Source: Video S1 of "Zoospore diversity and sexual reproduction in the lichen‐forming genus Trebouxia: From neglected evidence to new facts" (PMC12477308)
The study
The authors grow axenic cultures of four Trebouxia species, follow living flagellate cells by light microscopy, examine fixed cells by scanning electron microscopy, and search genomes for meiotic genes, to clarify the role of flagellate cells in the life cycle.

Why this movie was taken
It is part of the basic description of zoospores (flagellate, wall-less cells formed inside large mother cells called zoosporangia). It shows T. decolorans, isolated from the lichen Xanthoria parietina. About three weeks after subculture, cells were suspended in liquid Bold's Basal Medium and 5 µl was placed on a thin agar layer of the same medium on a slide, without coverslip or fixation. Cell groups lie in small pockets of water on the agar. Single-panel colour light microscopy, no stain or fluorescent marker; green is the cells' own colour. No clock is printed, and frame interval and total time are not stated. The printed scale bar reads 200 pixel; its length in µm is not given.

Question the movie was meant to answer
What happens to the mother cells and any zoospores during the recording, and what shape and motility do any visible zoospores have?

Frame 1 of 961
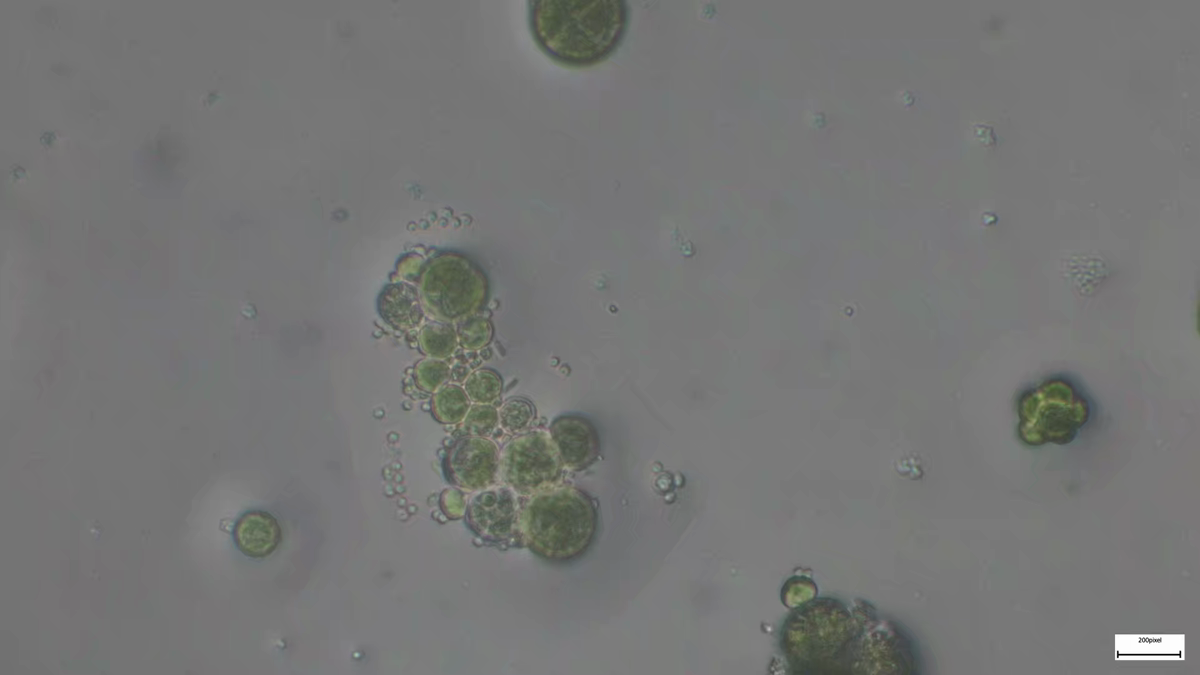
This culture of Trebouxia decolorans, the green algal partner of Xanthoria, contains cells at several stages of growth and division. In Trebouxia generally, a walled vegetative cell is nearly filled by one large lobed chloroplast. As it matures, its protoplast can divide repeatedly inside the mother wall, yielding either walled, non-motile daughters (autospores or aplanospores) or many small, naked zoospores with two flagella. Zoospores leave when the mother wall opens or softens, swim, then settle and build walls. Fresh liquid medium after weeks of growth probably favours release; the movie tests whether mother cells open here and how any zoospores look and move.

Now the large cells are intact, round and walled. Several are evenly green, consistent with an undivided chloroplast, though early division could be hidden. Others, at the upper left and lower end of the central cluster, have coarse, granular contents with pale gaps, so they may be zoosporangia with partitioned protoplasts, or ageing cells. The separate lobed packet looks like walled daughters still held together. Tiny pale spheres fringe the cluster; they could be settled zoospores, small daughter cells or non-algal particles, and I see no flagella. A single frame cannot show motility, so I cannot yet say any zoospore is swimming.

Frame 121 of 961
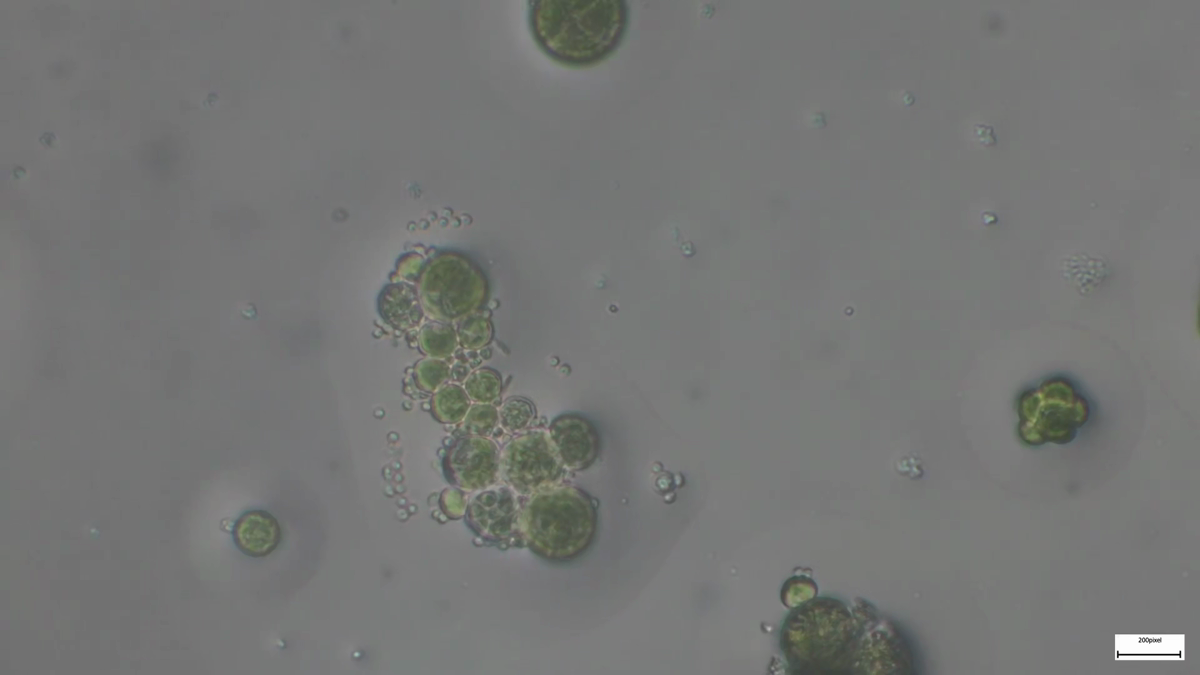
No mother cell releases zoospores over this stretch. The large walled cells keep their outlines, size and internal pattern, including the two coarse, granular ones in the central cluster. If those are zoosporangia, their contents are either still maturing or waiting for the wall to give way, though ageing cells would look just as static. The lobed packet also holds together, as expected for daughters still joined by wall material.

The tiny pale spheres stay in the same places and arrangements, which argues against their being actively swimming zoospores. They could still be settled cells, but they show no clear green chloroplast, so non-algal particles remain possible. Their rows beside the cluster may have been left by the shifting edge of the water film, which would also pin them to the agar. With the frame interval unknown, I cannot say how long this quiet period lasts.

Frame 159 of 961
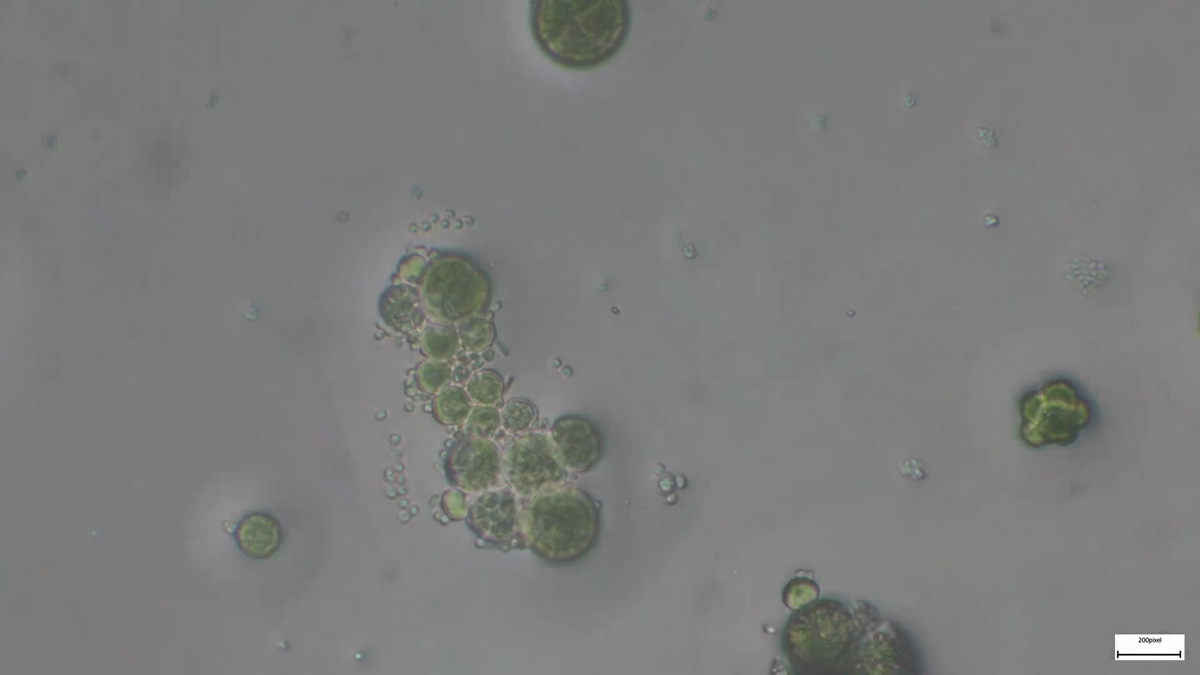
The mother cells are still holding their contents: no wall opens, no cell empties and nothing swims away. The large cells keep their size, and the slight differences in their texture match a small change of focus, so I would not read them as cleavage or chloroplast movement. The pale spheres keep their spacing while the whole field drifts together, so they still show no motility of their own.

The large cell at the upper edge of the field has pale lines crossing its green contents, and these persist here. They probably mark boundaries between daughter protoplasts, though gaps between chloroplast lobes could look similar. The granular cell at the lower end of the cluster likewise keeps its rounded compartments without any jostling. Flagellate daughters close to release might be expected to stir inside the wall, so these contents are probably immature or non-motile; vacuoles or storage bodies in an ageing cell remain possible.

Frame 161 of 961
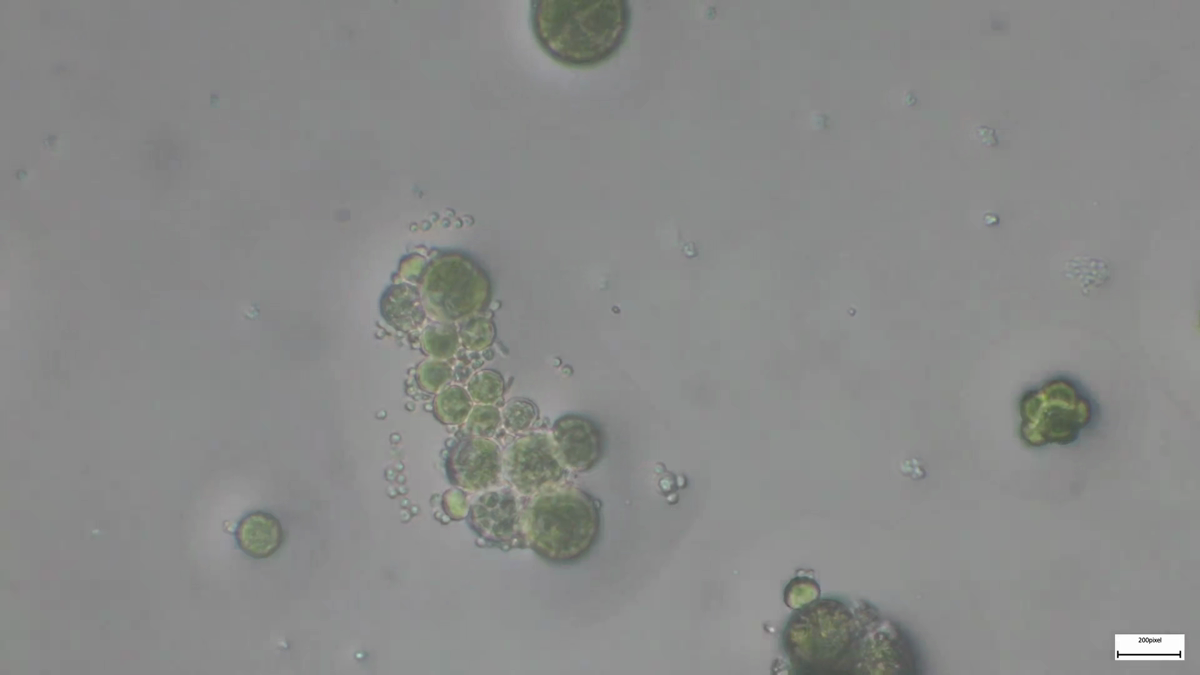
The mother cells do not visibly change over these two frames: every wall stays closed, the granular cells keep their compartments, and the lobed packet stays together. The pale spheres beside the cluster also hold their spacing, so none shows swimming. A few faint specks in the open liquid weaken while the background brightens slightly. They fade in place, which fits a small change in exposure or focus better than flagellate cells leaving.

So short an interval says little about whether the granular cells are maturing zoosporangia. In other green algae, cleavage of the protoplast usually takes far longer than the final opening of the wall, so a still moment is compatible with slow development inside, but equally with resting or ageing cells.

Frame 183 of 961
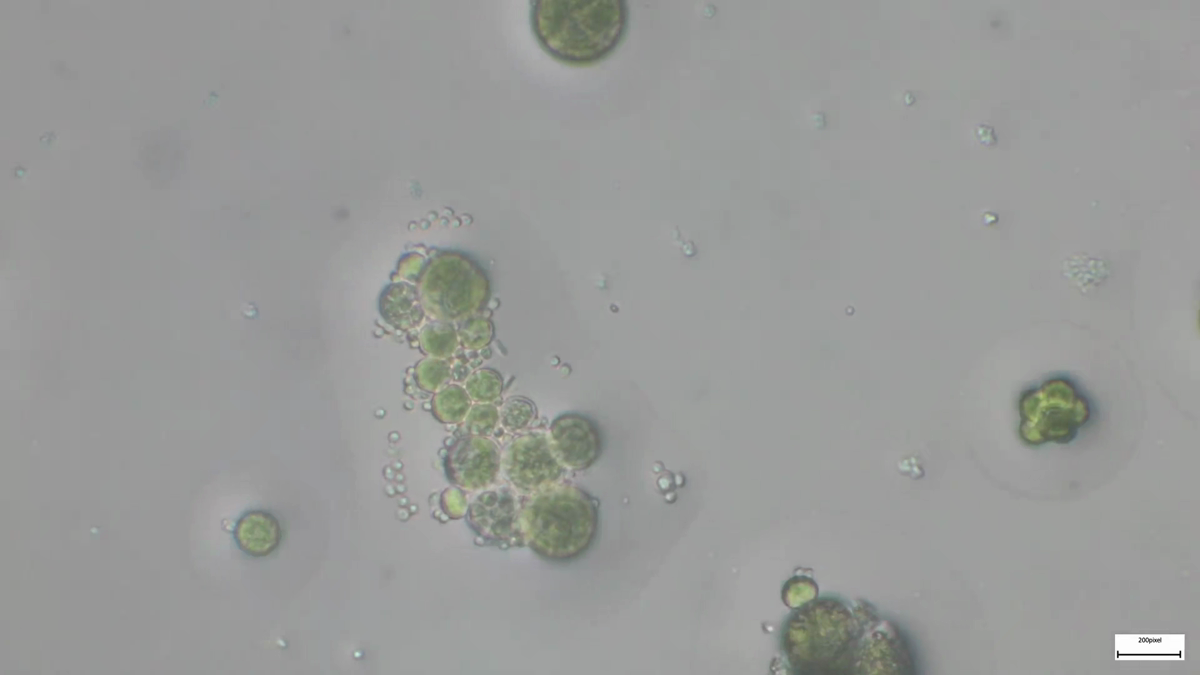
The mother cells still release nothing: the walls stay closed, the lobed packet remains joined, and no cell swims from any group. The granular cell at the lower end of the cluster shows its compartments less crisply, but neighbouring detail shifts too, so this looks like a focus change rather than cleavage.

What becomes clearer is the cells' immediate surroundings. Faint rims now outline the area around the cluster, the lobed packet and the lone cell. They sharpen early, then hold steady. They are probably the edges of the water pockets held around each group by surface tension, perhaps clearer because of focus or lighting, or because the film is thinning. A mucilage sheath is less likely, since the cluster's rim stretches out to a separate clump of spheres. My earlier phrase "open liquid" was therefore probably wrong, because the scattered specks may lie on nearly bare agar. Any zoospores released would probably be confined to these pockets.

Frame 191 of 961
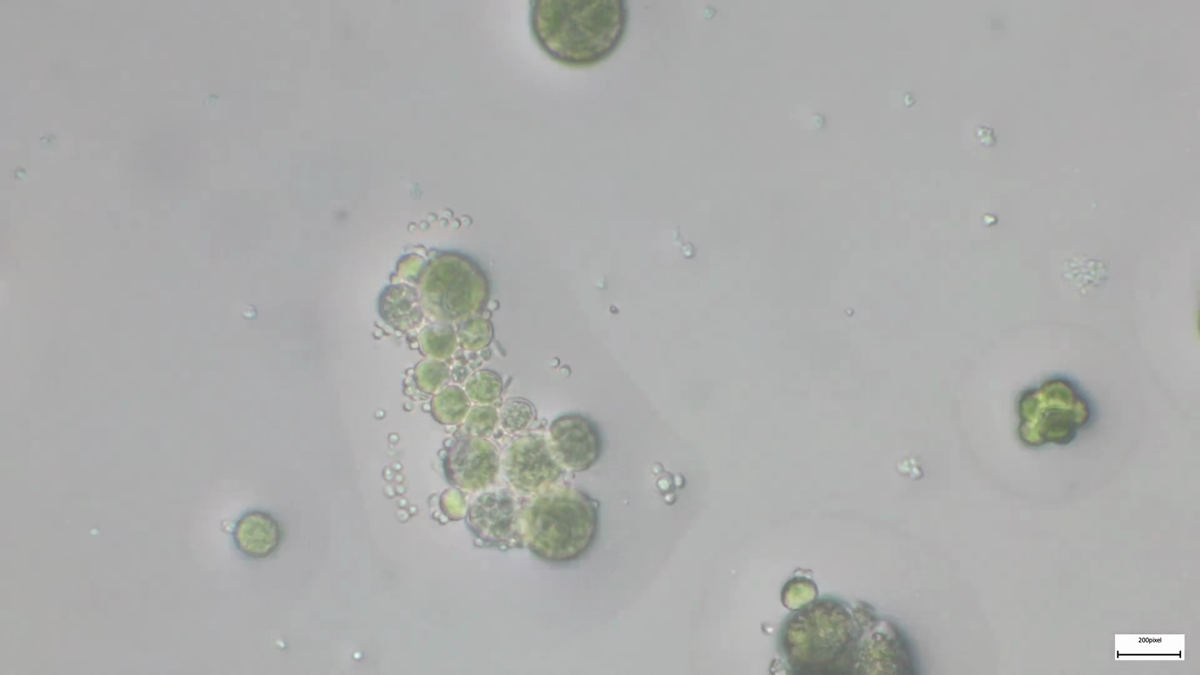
The algae show no visible change over these few frames. The mother cells stay closed, the granular cell at the lower end of the cluster keeps its compartments in place, and the small rounded daughters or young cells packed in the cluster's middle stay pressed together. No cell swims, and the pale spheres keep their spacing, including the pair and the small clump lying free of the cluster.

The water pockets stand out slightly more as the background brightens, and a faint rim now also shows around the group at the lower edge of the field. The central pocket's rim still runs out toward the separate clump in a nearly straight side. That shape fits a water film stretched between objects by surface tension better than a mucilage coat following the cells. The rims do not clearly move inward, so I cannot say the pockets are drying. The cells themselves show no shrinkage that would suggest water loss.

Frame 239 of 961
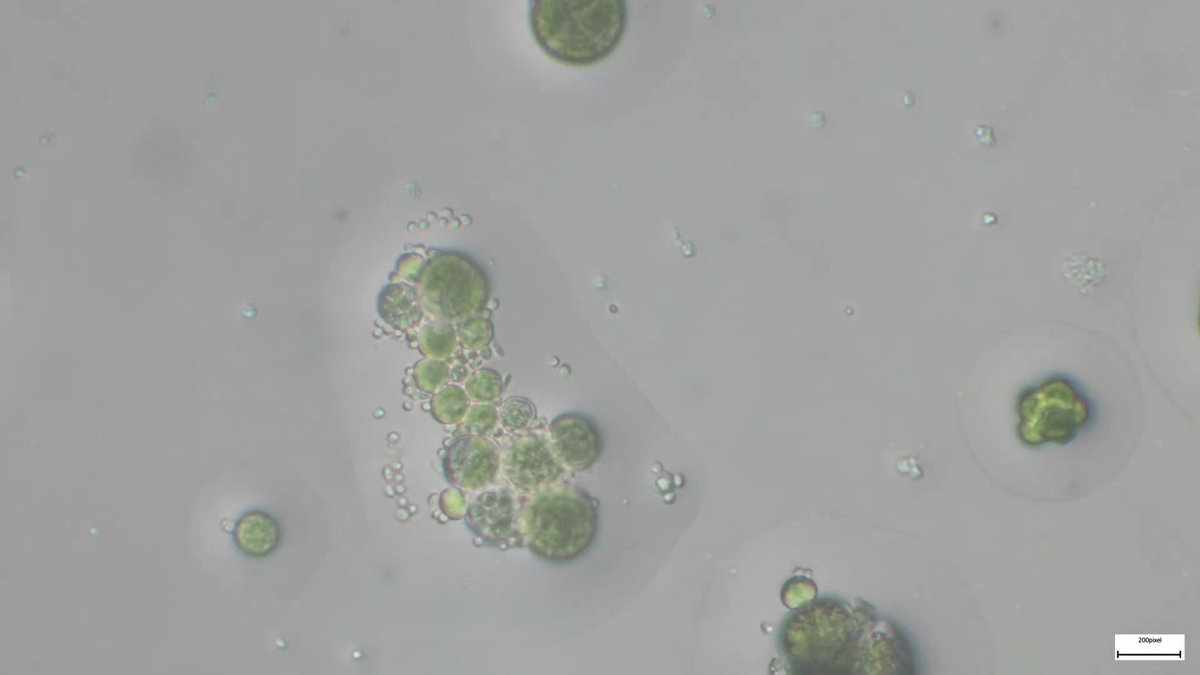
The mother cells remain closed and show no progress toward release. No wall splits, no cell empties or swells, and the granular cells and lobed packet keep their internal arrangement. The pale spheres also keep their places, so there is still no sign of swimming zoospores.

One small granular cell beside the middle of the cluster has a clear gap between its outer wall and its contents, and this gap stays the same width throughout. The protoplast has probably drawn back from the wall, either as it prepares to form spores or because the cell is ageing or dying. Its contents do not stir, so nothing here favours motile daughters.

The pocket rims become more distinct without clearly moving inward, while the illumination dims slightly. Focus or lighting could account for this, though slow thinning of the film between pockets remains possible. The cells' steady size gives no sign of water stress.

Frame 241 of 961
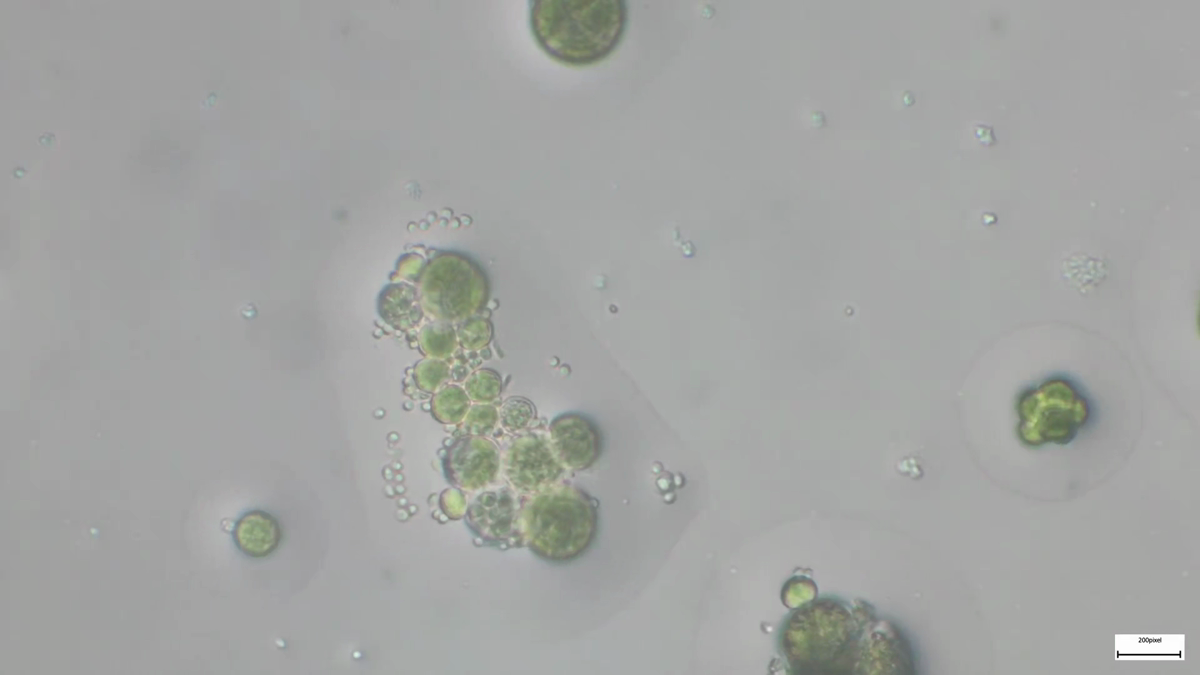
The algae do not visibly change over these two frames. Every mother cell stays closed, the coarse granular cells keep their compartments, and the lobed packet remains joined. The large cell at the upper edge also keeps the pale lines across its contents, which are still probably boundaries between daughters or gaps between chloroplast lobes. No cell swims, and the pale spheres hold their places. So short a step cannot show whether any protoplast is slowly dividing.

The pocket rims around the lone cell and the central cluster look fainter as the background brightens slightly, while their positions stay the same. A film that was steadily thinning should not reverse like this, so the growing clarity of the rims that I noted earlier is weak evidence for drying and more likely reflects lighting or focus. The cells probably still sit in stable pockets of water, with no visible shrinkage.

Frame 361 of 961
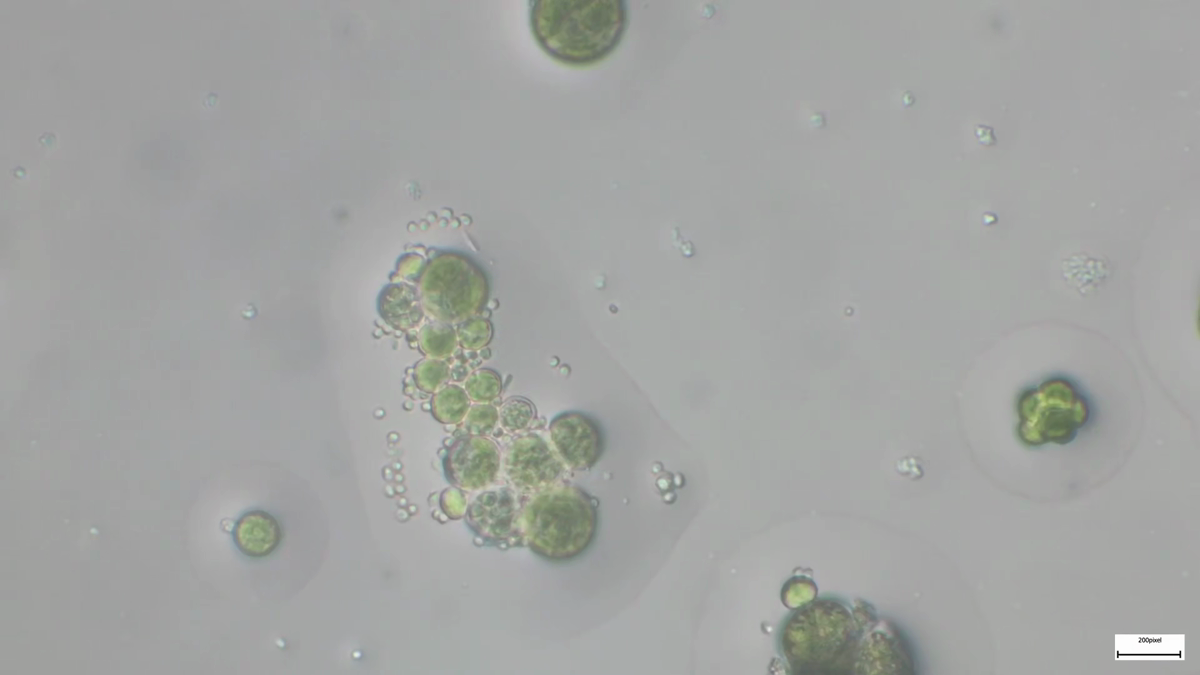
No mother cell opens, but a slender, rod-like body comes loose and travels. It has lain still against the small cells halfway along the cluster's open flank. Near frame 325 it pivots, glides up past the neighbouring cells and follows the edge of the large upper cell, ending in the water just off it. The pale spheres and a second, shorter rod beside it do not move, so general flow is unlikely and the rod probably moves itself. Trebouxia zoospores are known to be naked and flattened, so one seen edge-on could look this narrow; a rod-shaped bacterium is the other possibility. I see no flagella or chloroplast.

At the cluster's right, the dark green body pressed against a granular cell, just above the large lower cell, bulges very slightly outward, and its smooth contents begin to look lumpy. Focus is steady here, so this may be the first sign of activity inside a mother cell. The change is still too small to interpret. The other mother cells keep their outlines and contents.

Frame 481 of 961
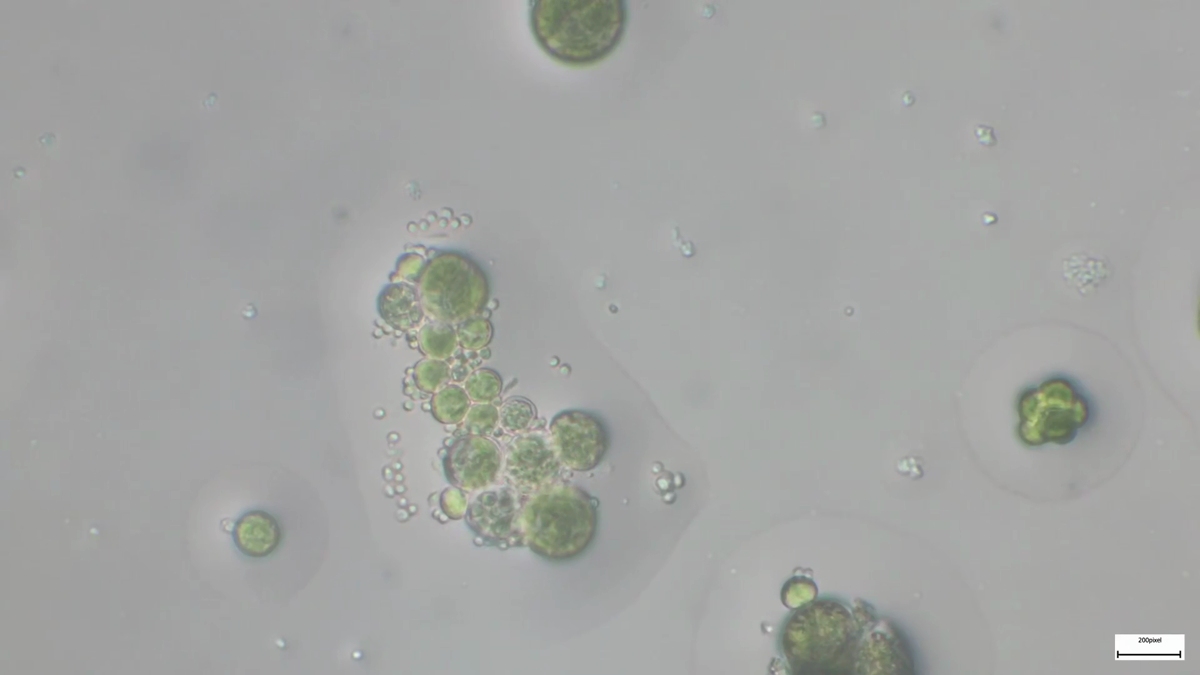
Two touching parts of the central cluster now change together. The dark green body at the right, just above the large lower cell, turns from fairly even to coarsely mottled and its outline area grows by about 9%, mostly late in the interval. The granular cell pressed against it changes the opposite way: its green thins by about a tenth and pale gaps open between its contents, while the large lower cell stays almost unchanged. Focus is steady, so this is a real change.

The granular cell is probably a zoosporangium whose divided protoplast is starting to pass into a thin sac bulging from its side. In another recording of this species from the same study, zoospores leave the mother wall through just such a growing sac. Two neighbouring cells maturing side by side could look similar, since the passage between them is not visible here. I cannot resolve individual zoospores, and nothing has escaped into the water.

The slender rod rests beside the large upper cell for most of the interval, then turns to lie just below the row of spheres. A faint speck wanders near the mottled body; it could be a cell or a particle jostled by the water.

